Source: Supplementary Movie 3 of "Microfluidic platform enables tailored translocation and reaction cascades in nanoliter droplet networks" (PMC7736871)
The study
The authors spot aqueous droplets of about 25 nL in oil with dissolved phospholipids (DPhPC) onto cavities in a plate. Touching droplets can form a droplet interface bilayer, a model of a cell membrane. The pore-forming toxin alpha-hemolysin is added to chosen droplets to let small molecules cross.

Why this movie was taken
It tests a three-step reaction split between droplets; no cells are filmed. In each three-droplet network, the top droplet holds lactose pre-incubated with lactase (gives glucose) plus alpha-hemolysin, the middle one glucose oxidase (makes hydrogen peroxide from glucose) and the bottom one luminol. Luminol and hydrogen peroxide give fluorescent 3-aminophthalic acid, viewed in grey with UV excitation. Several networks are in view as vertical columns; the single droplets between the upper and lower networks are not explained. The luminol droplet was added about 80 min after the other two were joined, and imaging began directly afterwards, one image every 15 min, played at 7 fps. No clock or scale bar; cavities are 300 µm wide.

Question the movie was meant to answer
Does fluorescence change in the droplets over time, and if so in which ones and when?

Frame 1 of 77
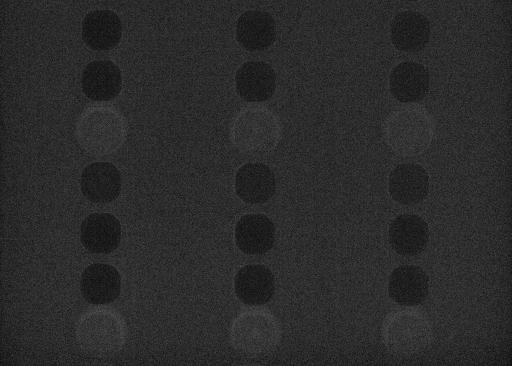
Six synthetic reaction chains, two per column, are at the start of recording, with the luminol droplet just added and little sign of product yet. In each network, the top droplet supplies glucose already released from lactose by lactase. Its alpha-hemolysin should assemble into heptameric pores in the lipid bilayer shared with the middle droplet; in similar droplets a labelled glucose crossed such bilayers only when the pores were present (PMC8717631). Glucose oxidase in the middle droplet would then use glucose and oxygen to make hydrogen peroxide, which is known to cross lipid membranes by itself (PMC8753180). Where peroxide meets luminol, oxidation should yield fluorescent 3-aminophthalic acid, so a gain beyond luminol's own glow would report the linked reaction.

The enzyme droplets show no detectable fluorophore, so only their cavities appear, as dark discs in a faintly glowing plate. All six luminol droplets already glow well above that dark level, which probably reflects luminol's own weak fluorescence under UV, although a little early product cannot be excluded. The single sites are also dark, with no droplet outline, so they may be empty cavities. Glucose and peroxide may have built up during the 80 min head start, but both are invisible here, and the frame cannot show whether bilayers or pores have formed.

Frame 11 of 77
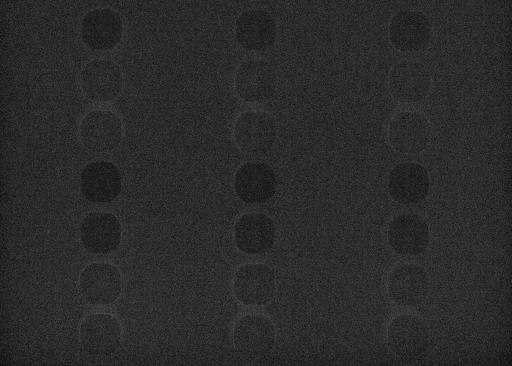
The luminol droplets are losing fluorophore to the glucose oxidase droplets. In all six networks the luminol droplet dims as the middle droplet brightens, beginning within the first half hour and slowing after about 75 to 100 min; by 2.5 h the two are nearly equal. This is probably luminol itself, which is small, diffusing down its gradient through a shared bilayer. Alpha-hemolysin was loaded only in the top droplet, so this crossing need not involve pores; some small dyes cross pore-free droplet bilayers on a similar platform (PMC8014892). The two droplets keep separate outlines and equalise over an hour or more, which argues against fusion.

The top droplets brighten as well, from about 0.5 to 1 h, and by 2.5 h have gained about half as much as the middle ones, so the second step starts well before the first is complete. The single sites stay dark.

Each network's summed signal has already grown by about half, more than moving a fixed pool should allow. Some 3-aminophthalic acid may be forming, but luminol could also glow more strongly once diluted or at another pH, so transfer and reaction cannot yet be separated.

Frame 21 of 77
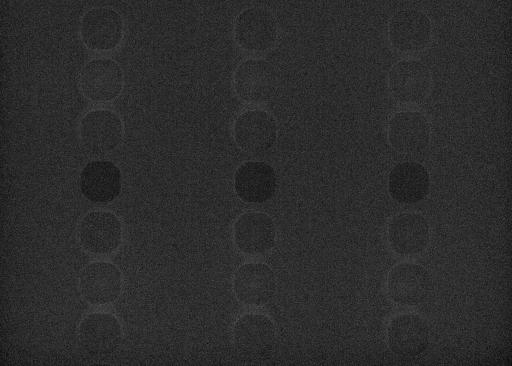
The fluorophore keeps spreading into the third compartment, the lactose/lactase droplets. In all six networks the top droplet goes on brightening at a steady pace between about 2.5 and 5 h, and by the end it has reached roughly the level of the luminol droplet and about 80% of its glucose oxidase neighbour's gain. The six networks fill at nearly the same relative pace. The order fits stepwise diffusion, with the middle droplet filling first. Alpha-hemolysin pores may carry this second step, but without a pore-free control the movie cannot show that.

Sharing a fixed pool should dim the middle and luminol droplets as the top one fills. Instead the luminol droplets hold steady and the middle ones brighten by about a quarter, so the summed signal reaches about twice its starting value. New 3-aminophthalic acid is therefore probably being made, although a change in luminol's own brightness with dilution or pH is not excluded.

The single sites stay dark between two filled neighbours. If they hold droplets, this is further evidence against leakage through oil.

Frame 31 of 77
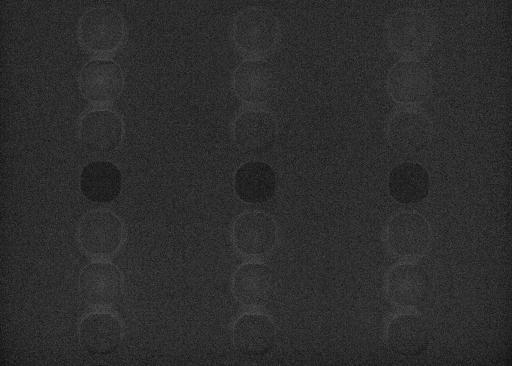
The networks go on making fluorophore rather than only sharing it. Between about 5 and 7.5 h the glucose oxidase droplets brighten gradually and remain the brightest compartment in all six networks. The lactose/lactase droplets rise at about the same pace in upper and lower networks, and in all six they now outshine the luminol droplets. The luminol droplets have begun to rise a little too. With all three compartments gaining at once, redistribution alone cannot explain the change, which strengthens the case for new 3-aminophthalic acid.

Luminol that entered the middle droplet is probably being oxidised where peroxide is made. The product is more highly charged than luminol, so it should cross a plain bilayer poorly but could pass through alpha-hemolysin pores into the top droplet, which would fit the lagging luminol droplet. Acidification by gluconic acid could also alter fluorescence, and the signal is still faint. The single sites stay dark, arguing against a general rise in illumination.

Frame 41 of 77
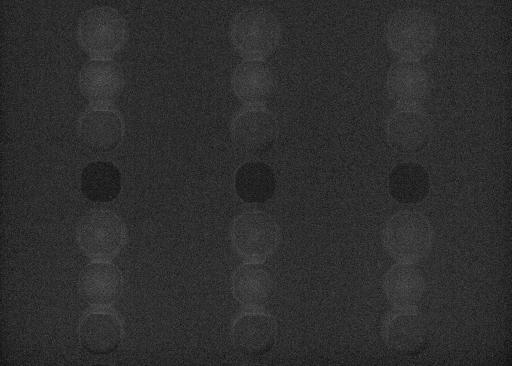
The networks keep making fluorophore, and it builds up on the enzyme side of each chain. Between about 7.5 and 10 h the glucose oxidase and lactose/lactase droplets brighten steadily in all six networks, with no sudden jump, and the gap between them and the luminol droplets widens. The luminol droplets rise about half as fast.

Luminol spreading passively could equalise the droplets but could not make both receivers brighter than their source, so this pattern further supports new 3-aminophthalic acid. Probably luminol is oxidised mainly in the glucose oxidase droplet and the product shared through alpha-hemolysin pores with the top droplet, while the pore-free luminol bilayer holds it back. Peroxide could also cross into the top droplet and oxidise luminol there, and the movie cannot separate these routes.

The luminol droplets are now about 5% narrower than when they were equally bright at the start, and their far side has drawn back enough to uncover a faint dark sliver of cavity. Water is therefore probably leaving them, but this loss is too small to explain a summed signal about three times the starting value. A pH effect on fluorescence remains possible. The single sites stay dark.

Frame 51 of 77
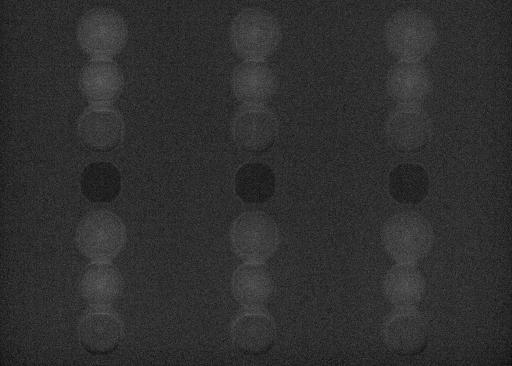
The reaction chains are still accumulating fluorophore between about 10 and 12.5 h, and faster than before. In all six networks the glucose oxidase and lactose/lactase droplets brighten smoothly, and the middle droplet stays slightly the brightest. A gain that speeds up suggests that glucose, oxygen and luminol have not yet run out, and would fit peroxide building up faster than luminol consumes it. Oxygen can probably be replenished from the surrounding oil, which would help glucose oxidase keep making peroxide.

The luminol droplets rise too, and by the end of this interval most have regained or passed the brightness they started with, but they still climb only about half as fast as the enzyme droplets. Some peroxide may be crossing and oxidising luminol there, or some product may be leaking back; light spread from the brighter neighbours could add a little. The persistent step at this interface fits a bilayer that passes the charged product slowly, as I proposed, though it does not show where oxidation occurs. The single sites remain dark, so the gain is confined to the connected networks.

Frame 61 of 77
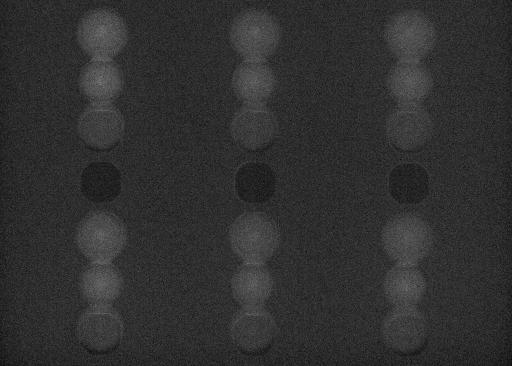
The chains are still making fluorophore at 15 h, and all three compartments share in the gain. In all six networks the glucose oxidase and lactose/lactase droplets brighten without a jump, at a rate that has risen again by roughly a quarter to two fifths. The lactose/lactase droplets now climb fastest and have nearly caught the middle ones. The luminol droplets also rise and stand clearly above the surroundings, but they remain the dimmest compartment.

An accelerating rise would fit oxidation of luminol as the limiting step while peroxide accumulates, because peroxide alone is known to oxidise luminol poorly without a catalyst such as peroxidase. Peroxide supply that itself speeds up could give the same curve. The sharp step in brightness at the luminol interface persists in every network, so those droplets have not fused and the barrier still restricts exchange.

The upper left network is brightest, but relative to its own starting luminol signal it has gained no more than the other two upper networks, about 5.5-fold. Its lead therefore probably reflects more detected signal from the outset, such as uneven illumination, rather than faster chemistry. The single sites stay dark.

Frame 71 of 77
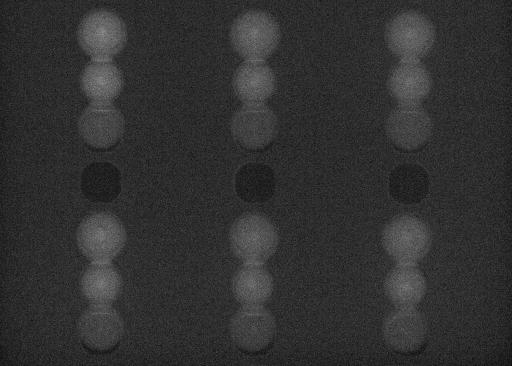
The chains are producing fluorophore faster than before at 17.5 h, more than 18 h after the enzyme droplets were joined, so no reactant appears exhausted. Since 15 h the glucose oxidase droplets have gained about a quarter and the lactose/lactase droplets about a third in brightness, and the two are now nearly level; in the upper left network the lactose/lactase droplet has overtaken its neighbour. Product is thus either crossing freely between these two compartments, as expected if pores connect them, or also forming at the lactose/lactase end. The luminol droplets gain about a fifth but remain the dimmest compartment. Exchange across the luminol interface is therefore still too slow to erase the difference that builds up on the enzyme side.

The enzyme droplets glow most at their centres and fade toward their edges, as expected for a solute dissolved throughout a rounded drop rather than one gathered at the lipid. Most droplets are about 1 to 2% narrower than at 15 h, so water loss or osmotic water movement may concentrate the solute slightly, by some 5% in volume, far less than the gain in brightness. The single sites stay dark, so the fluorophore remains confined to connected networks.

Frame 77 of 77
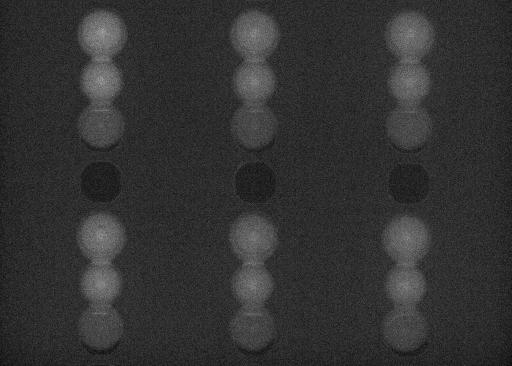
The networks are making fluorophore at their fastest rate when recording ends at 19 h. In all six, the lactose/lactase droplets gain nearly a fifth, the glucose oxidase droplets about a sixth and the luminol droplets about a seventh in this last 1.5 h, so the luminol droplets rise too while staying dimmest. The lactose/lactase droplet now equals or slightly exceeds its neighbour in nearly every network. With no plateau, the final yield remains unknown. Droplet outlines hold nearly steady, so water loss explains little of this gain, and the luminol interface still separates two brightness levels.

Over the whole movie, fluorescence first moved from the luminol droplet into the middle droplet and, with a lag, the top one, probably as luminol itself. The summed signal grew from the first hours and ended about six to eight times its starting value, most of it in the two enzyme-side droplets, which fits slow oxidation of luminol to 3-aminophthalic acid there. The single sites stayed dark, confining the signal to connected networks. Without networks lacking an enzyme or alpha-hemolysin, the movie cannot show that the full cascade or the pores are required, or exclude slow luminol autoxidation or a pH effect.

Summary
Each network is a synthetic reaction chain: lactase-derived glucose feeds glucose oxidase, whose hydrogen peroxide should convert luminol to fluorescent 3-aminophthalic acid. Lipid bilayers presumably separate the droplets, with alpha-hemolysin added at the glucose end.

At 0 h only the luminol droplets glow weakly. Over about the first 2.5 h they dim as the glucose oxidase droplets brighten; the lactose/lactase droplets start to rise within about the first hour, more slowly, and catch the luminol droplets by about 5 to 6 h. This order fits luminol itself diffusing stepwise up the chain.

The summed signal of each network grows from the start: by about half at 2.5 h, to about double at 5 h and six- to eightfold at 19 h, which sharing a fixed pool cannot explain. The enzyme-side droplets brighten ever faster, without a plateau. The lactose/lactase droplets trail the glucose oxidase droplets until about 15 to 18 h, then draw level or pass them in nearly every network. The luminol droplets are lowest at about 3 to 4 h, recover from about 5 h, regain their starting brightness at about 10 to 13 h and stay dimmest. Slow luminol oxidation on the enzyme side, with product held back at the luminol interface, is the likeliest account. The single sites between networks stay dark, so the signal is confined to connected networks.

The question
Yes, fluorescence changes in all three droplets of all six networks, and not at the single sites. The luminol droplets dim first (frames 1 to 11), the glucose oxidase droplets brighten from the first half hour, and the lactose/lactase droplets follow from about frames 3 to 6. Net gain is measurable by frame 11, beyond simple sharing by frame 21 to 31, and accelerates to frame 77, strongest in the two enzyme-side droplets.

The movie answers where and when clearly, but only partly shows that the three-step cascade causes the gain. It has no networks lacking lactase, glucose oxidase or pores, and cannot distinguish luminol from product or exclude autoxidation or a pH effect. The single sites show no droplet outline and may be empty cavities, so they control for illumination better than for leakage.

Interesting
1. The final signal is highest away from the luminol source. Product may form in the enzyme droplets and be trapped there by its charge, or acidification may change fluorescence. The pattern is certain, the cause is not. Test by placing 3-aminophthalic acid in single compartments, with and without pores, and by measuring spectra and pH.

2. The gain speeds up for 14 h: enzyme droplets brighten two to four times faster at the end than at 5 to 7.5 h. Peroxide building up ahead of slow luminol oxidation would do this; a product or pH effect on the reaction could too. I am confident of the acceleration, provided the display is linear, but not of its cause. Test by adding peroxidase, or by loading a fixed peroxide dose instead of the enzymes.

3. Fluorophore leaves the luminol droplet within the first hours, although alpha-hemolysin was loaded at the opposite end. Luminol probably crosses plain bilayer, as some small dyes do on a similar platform (PMC8014892), though pores reaching that interface cannot be excluded. I am fairly confident of the transfer, less of the route. Test with luminol beside buffer, without toxin, while recording bilayer conductance.

4. The luminol droplets narrow by about a tenth over 19 h and draw toward their neighbours, uncovering a dark crescent of cavity on the far side, faint by about 10 h and plain afterwards. The enzyme droplets narrow a little too. The calcium network in Supplementary Movie 2 does the same at its ends, so the cause is probably water loss or osmotic flow rather than this reaction. I am fairly sure of the shrinkage. Test with brightfield volume measurements and osmotically matched droplets.

